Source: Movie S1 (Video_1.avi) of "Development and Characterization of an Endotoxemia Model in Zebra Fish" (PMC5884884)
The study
The authors inject a single dose of LPS (endotoxin from Pseudomonas aeruginosa, 25 ng chosen as the standard dose) directly into the bloodstream of zebrafish larvae at 3 days post fertilization, with PBS injection as control, and follow the response of the whole animal.

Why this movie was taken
It is part of the basic description of injected larvae, looking at the circulation in the caudal artery and vein. Two larvae are shown, both at 8 hours post injection (hpi): PBS-injected (top) and LPS-injected (bottom). The images are greyscale and appear to be transmitted light, with no fluorescent marker; the genotype is not stated. Live larvae were imaged in medium with tricaine. Fixed red arrows were added by the authors to the bottom panel to mark places of interest. The printed clock runs from 00:00 to 00:40 over 41 frames; its units are not stated (probably min:s). Scale bar 100 µm.

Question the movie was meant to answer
What does blood flow in the tail vessels look like 8 h after LPS injection, compared with PBS injection?

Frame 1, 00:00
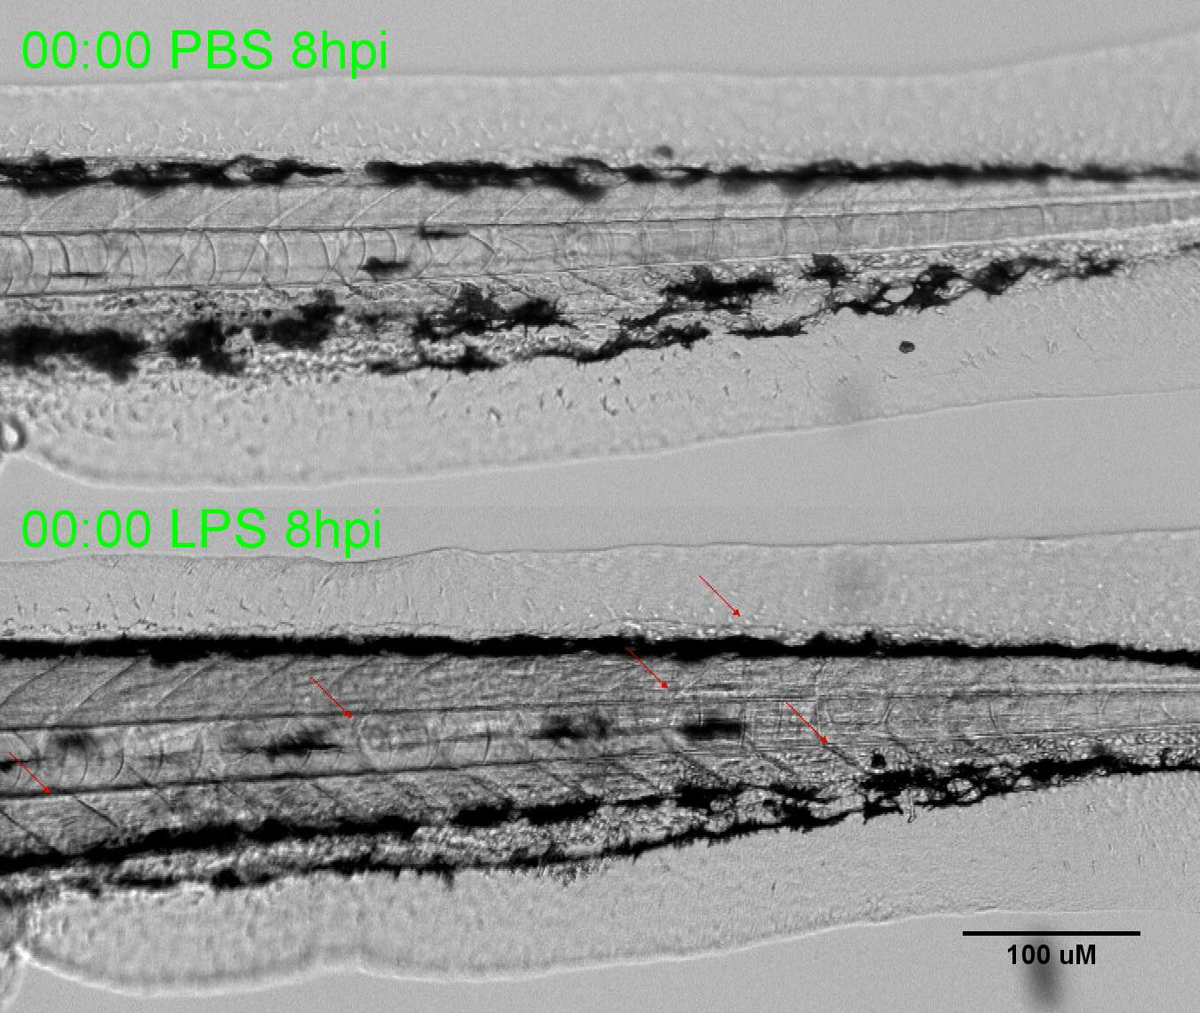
Two zebrafish tails, each just over three days old, carry a simple circuit. The heart drives nucleated red cells tailward through the caudal artery, just beneath the notochord, and they return through the caudal vein and its plexus below. Fine intersegmental vessels cross the muscle segments: the arterial ones carry blood up to a dorsal vessel along the back, and the venous ones carry it down again. The plexus also houses blood-forming tissue, rich in macrophages and neutrophils at this age.

Endotoxin in the blood can activate these leukocytes and the endothelium; in other models it makes vessels leaky, including in the zebrafish tail (PMC11676162), promotes cell sticking and weakens the heart. Any of these could slow flow, so the experiment compares moving blood cells 8 hours after LPS or PBS.

Both tails keep their basic architecture: vacuolated notochord, slanting segment boundaries and fin folds. In the PBS larva, rows of rounded bodies, probably red cells, line the artery. In the LPS larva, the artery should run in the clear strip between the notochord and the upper ventral pigment line, so pigment leaves it open to view, while it hides parts of the vein and dorsal vessel. The LPS larva's fin-fold margins undulate and its muscle looks darker and coarser, possibly from swelling or tissue stress, but posture, focus or individual variation could explain this. The arrows point to the dorsal vessel, two intersegmental vessels and two places along the artery, probably where the authors saw obstructed circulation. A single frame cannot show whether blood is moving; displacement of cells will decide that.

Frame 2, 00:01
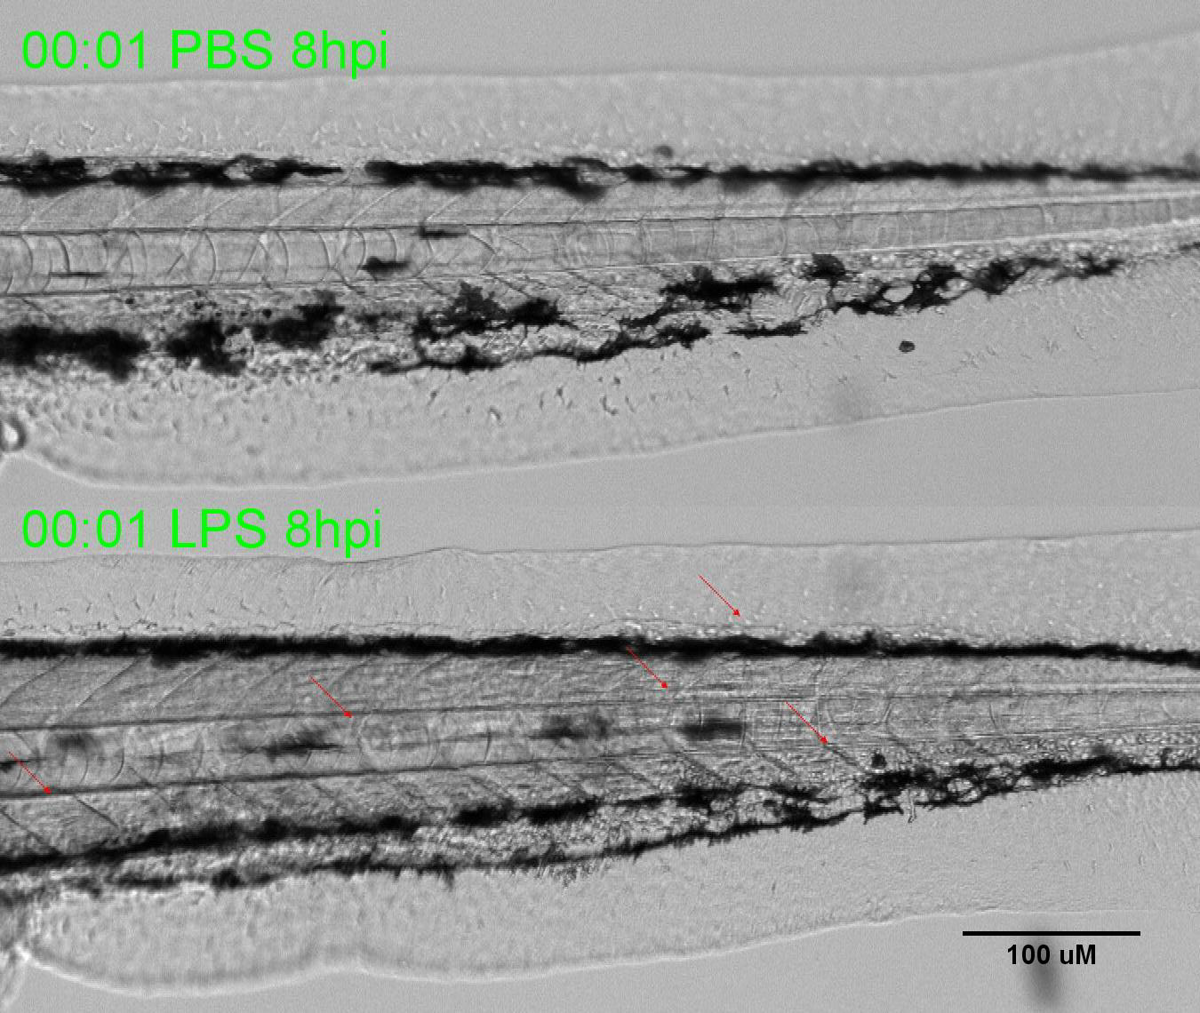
Blood already moves differently in the two tails. In the PBS larva, the rounded bodies that lined the caudal artery give way to a lengthwise smear, and the packed cells of the vein and plexus take up a new arrangement, while notochord, pigment and fin keep theirs. Neither larva twitches. If the clock counts seconds, this is expected: a larval heart of this age typically beats two or three times between frames, carrying red cells far beyond their starting points, so no control cell can be matched.

In the LPS larva, single cells can be matched. A short file of dark bodies, probably blood cells, lies in the otherwise sparsely filled artery just beneath the notochord at the head end of the field, beside an arrow, and it has moved by less than about 1 µm. Isolated bodies farther along the artery and the grain of the ventral strip also stay put. Fine lengthwise streaks appear across muscle and notochord too and are an imaging effect, not flow. One interval could catch a pause between beats, but it already suggests far slower arterial flow after LPS.

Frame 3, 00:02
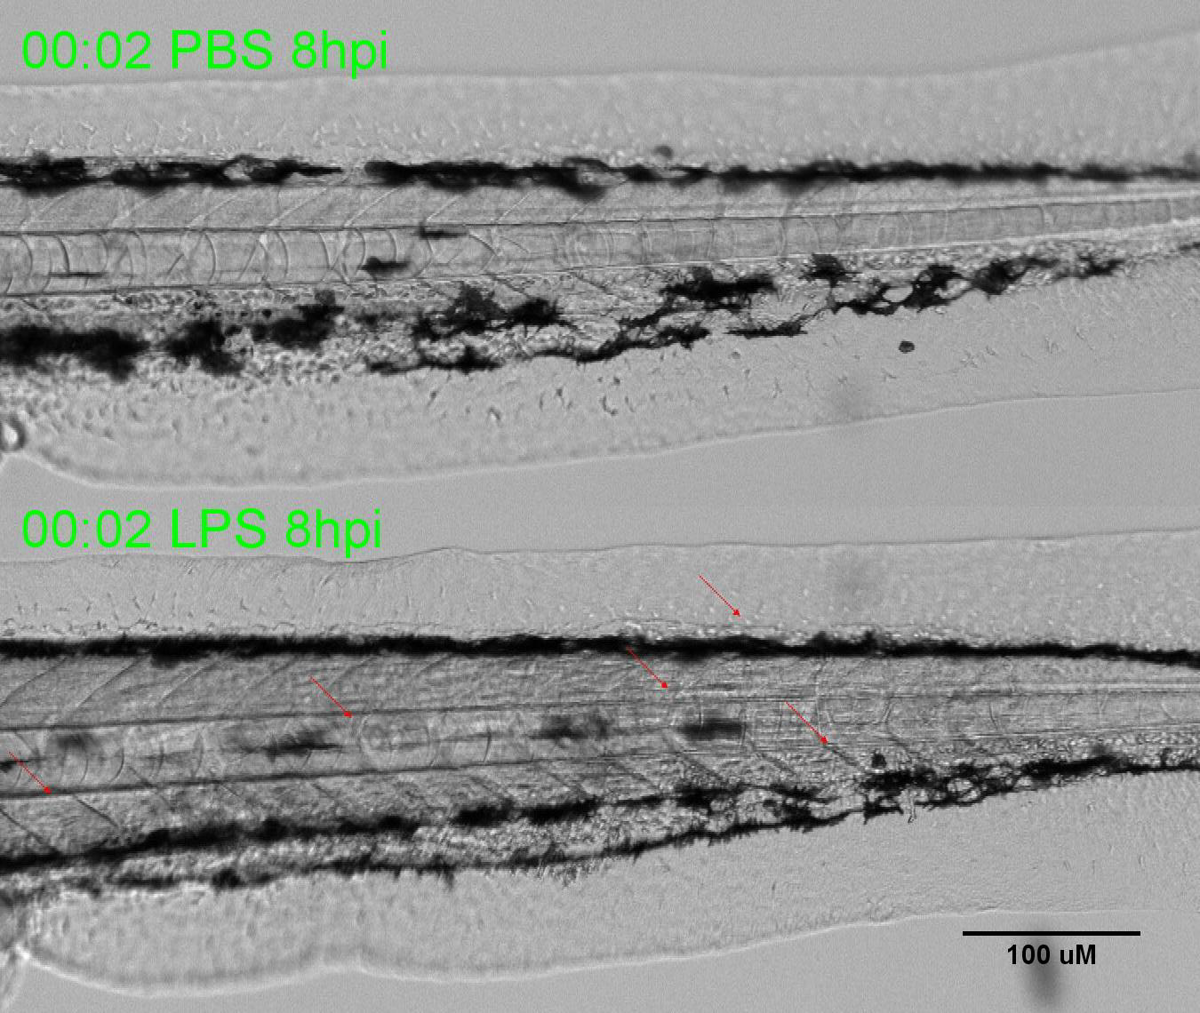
Blood keeps moving in the control tail. Directly beneath the PBS larva's notochord, where the caudal artery runs, the contents were smeared lengthwise a moment ago and now resolve into rows of small rounded bodies, probably red cells. The cell-filled venous region below also changes its grain. Notochord cell boundaries and melanophores stay put and equally sharp, so neither a twitch nor refocusing explains the change.

The likely cause is pulsatile flow: cells blur when the heartbeat pushes them quickly and become distinct as they slow between beats. Sampling this sparse cannot give speed or direction here, because no cell can be matched between frames.

In the LPS larva, the file of dark cells in the artery near the head end slips back toward the head by about 1 µm, and isolated cells farther along recoil slightly too, while notochord and muscle stay still. Cells pushed steadily would not reverse, so they are probably being rocked by a weak pulse with almost no net flow behind it. The ventral strip, where the vein should lie, keeps its grain.

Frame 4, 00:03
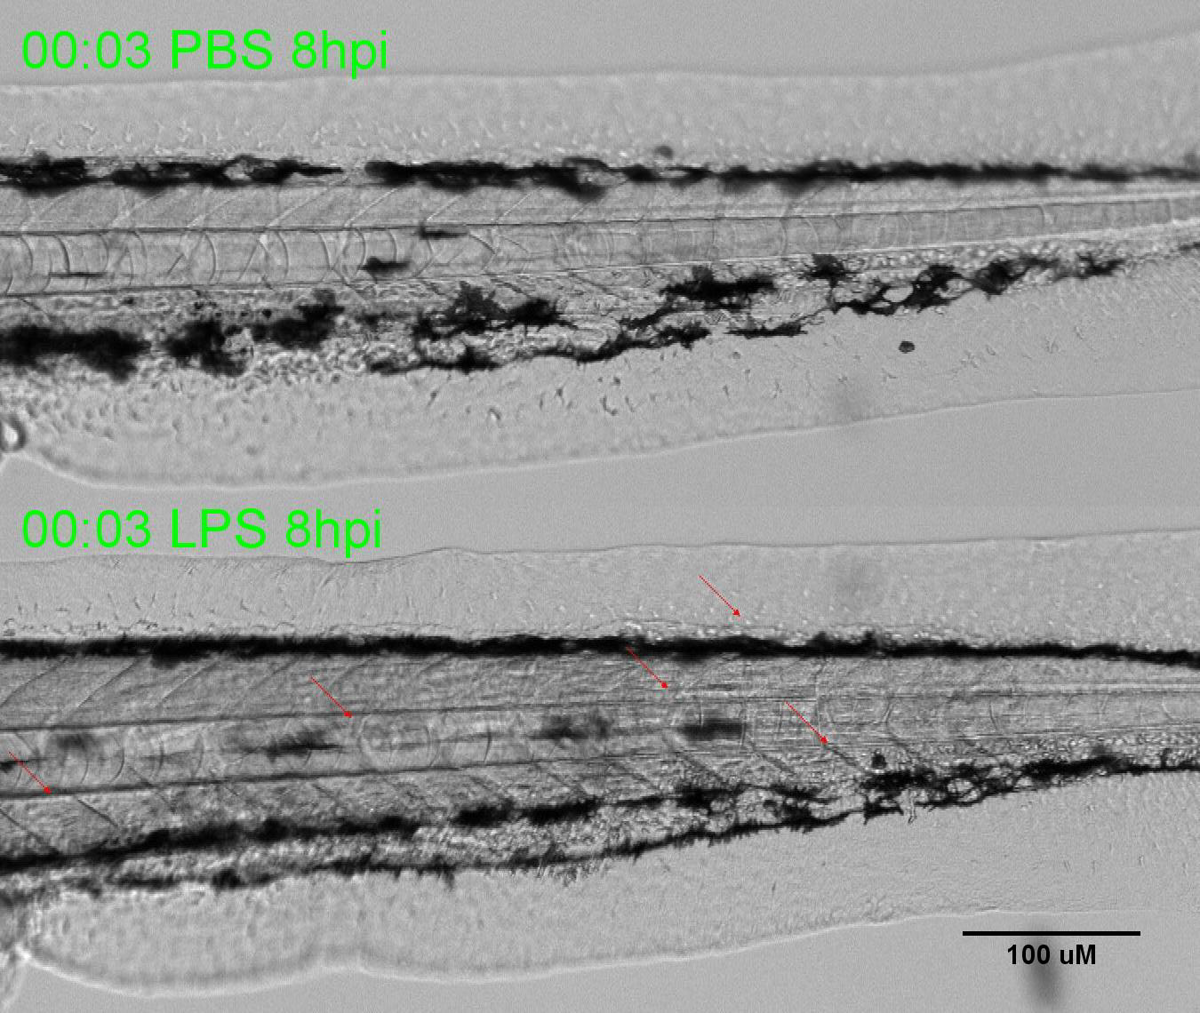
Blood keeps moving through the control tail. The rounded cells that had lined up in the PBS larva's caudal artery lose their outlines and blend into lengthwise texture again, while the caudal vein and plexus below exchange their beaded grain for a coarser, wavy one. Notochord boundaries, melanophores and small fin-fold cells hold their positions, so the blood is being rearranged within a still animal.

Clear, then smeared, artery contents fit flow that speeds up and slows with the heartbeat, although video compression could add to the smearing. The vein's change probably reflects red cells turning over on their way back to the heart; neither direction nor speed can be read.

In the LPS larva, the file of cells in the artery near the head end hops tailward by nearly 4 µm, more than undoing its earlier backward slip. An isolated cell midway along the artery advances almost 3 µm in the same interval. Separate cells jumping together, in the direction arterial blood should travel, point to a pressure pulse from a heart that still beats. The ventral strip does not rearrange, so this push brings no visible return flow.

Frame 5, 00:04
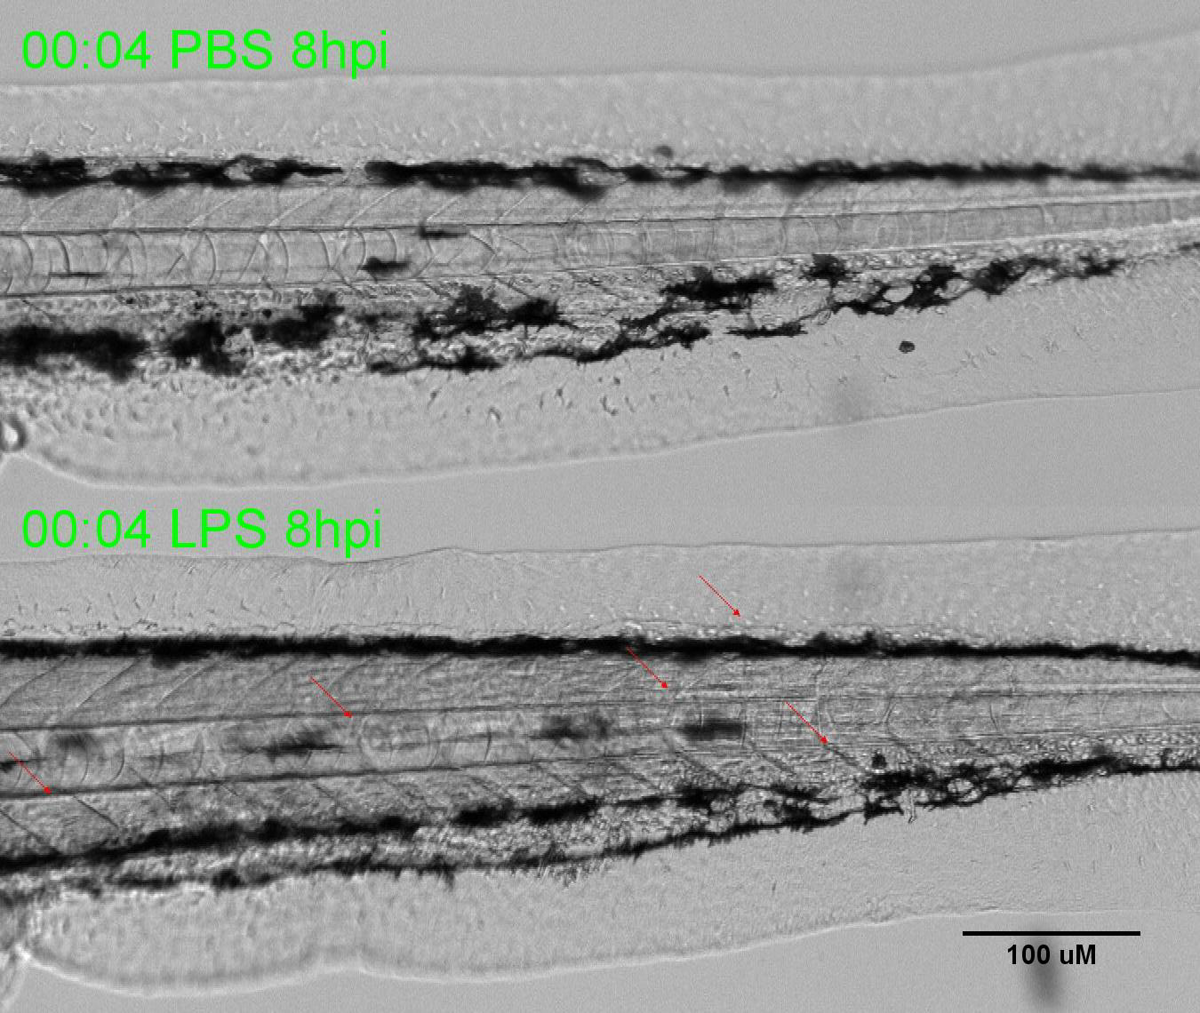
The control circulation keeps turning over its cells. Beneath the PBS larva's notochord, the smooth lengthwise texture of the caudal artery breaks up into short dark flecks, probably red cells caught at a slower point in the heartbeat. In the vein and plexus below, the looping grain gives way to a flatter, more lengthwise one. Melanophores, segment boundaries and fin-fold cells stay fixed, so the change is confined to tissue that carries blood. No cell can be matched between frames, so direction and speed remain unknown.

The LPS larva's arterial cells pause: the file near the head end stays within half a micrometre of its last position after its tailward hop. Hop and pause fit blood that is nudged by each pulse but barely carried forward, as expected upstream of a high resistance or with a weak heart. The grainy strip between the two ventral pigment lines, where the vein and plexus should lie, keeps its texture. That supports slow or stalled venous return, although resident blood-forming cells would also look stationary there.

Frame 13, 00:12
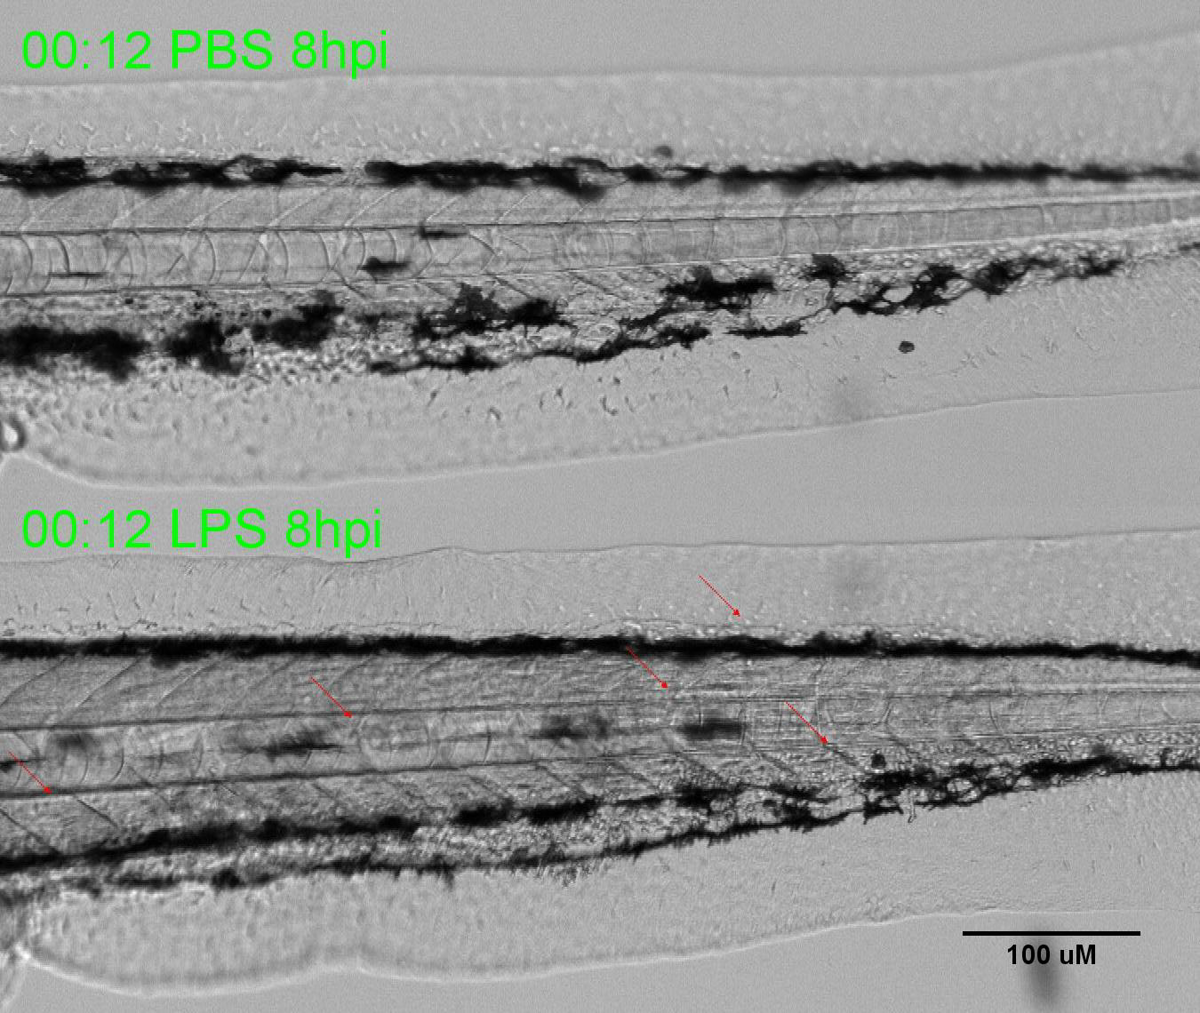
The control circulation is in a steady state: red cells keep passing through the PBS larva's tail without the vessels emptying or clogging. Its caudal artery has traded separate flecks for smoother lengthwise texture, and the looped grain of the vein and plexus has rearranged repeatedly, while melanophores, notochord and fin-fold cells stay fixed. Single cells also cross its intersegmental vessels from moment to moment, so the fine branches are perfused too.

The LPS larva's artery is creeping, not stopped. Its file of cells near the head end has spread into three separate bodies that advanced tailward about 6 µm, by small hops with slight recoils, and two isolated cells farther along moved about 4-5 µm. That is below 1 µm per clock step; if the steps are seconds, it is about a thousandth or less of the peak speeds reported in the caudal artery of normal 3-day larvae, 1.3-3.1 mm per second (PMC9251365). In the arrowed vessel crossing the notochord, a dark body comes into view and edges ventrally. The exposed ventral strip keeps its grain, so return flow there is slow or absent. Leukocyte sticking, fluid leak or a weakened heart could each cause this, but none can be seen here.

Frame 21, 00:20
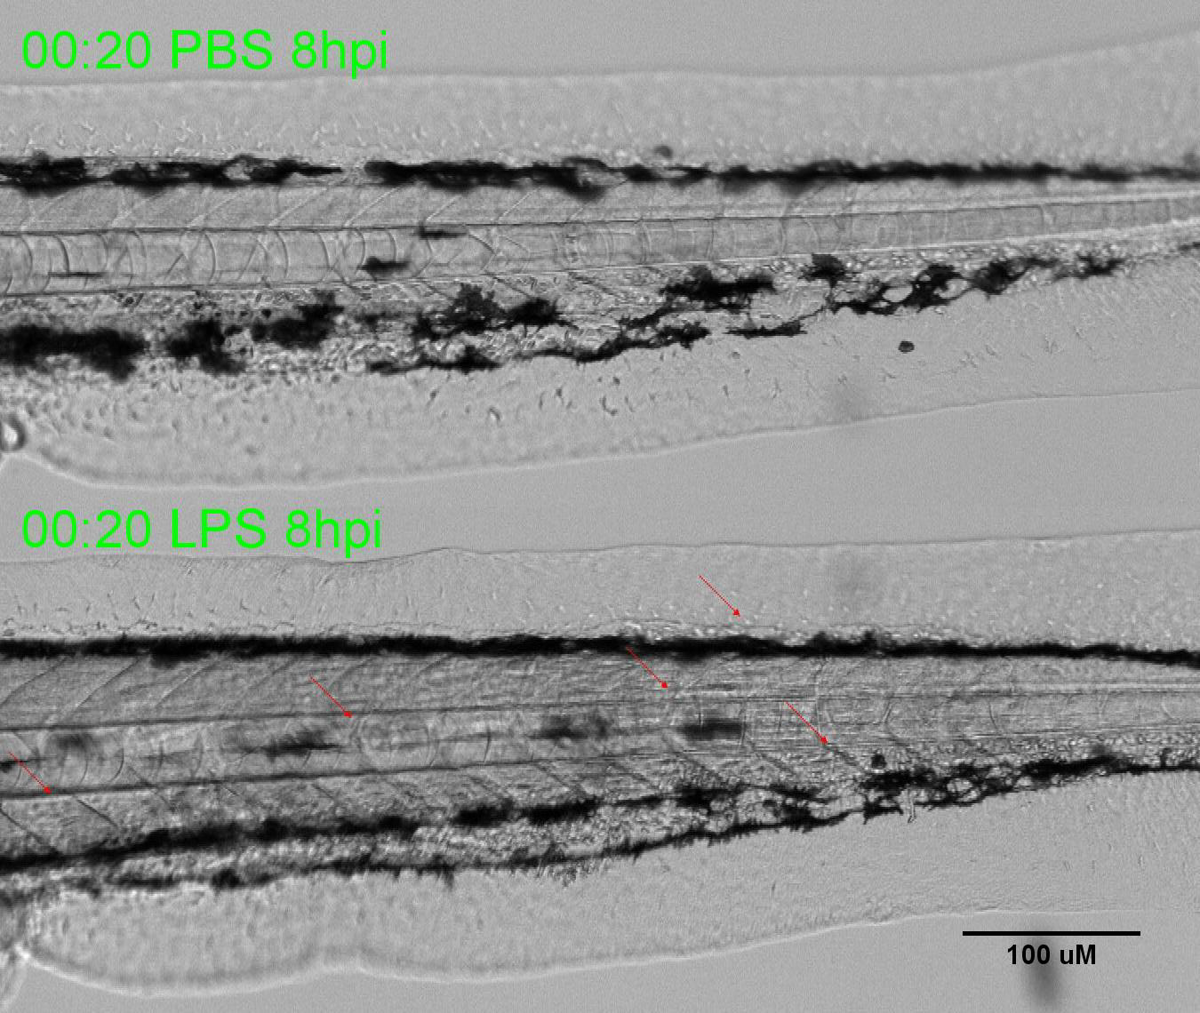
The control larva is still perfusing its tail at a steady state. Its caudal artery again shows separate rounded bodies, probably red cells at a slow phase of the heartbeat, and the grain of the vein and plexus has rearranged once more. Pigment, notochord and fin-fold cells hold still, and neither vessel fills or empties over the interval.

The LPS larva's artery goes on creeping tailward. The three cells near the head end advance 7-12 µm and draw apart, a fourth appears behind them, and an isolated cell that had hardly moved before now travels about 12 µm. Cells at three well separated sites tend to hop and recoil in the same frames, as a shared pulse would make them do. Toward the tail tip, the band beneath the notochord is tightly filled with bodies that shift by only a fraction of a micrometre. Sparse, creeping cells leading into a packed, almost static stretch would fit resistance in the distal vessels, though a weak heart alone could let cells settle there. The ventral strip remains unchanged.

The LPS tail's intact notochord and segments do not argue for good flow: zebrafish this young survive for days without circulation on oxygen delivered by diffusion (PMC7969590).

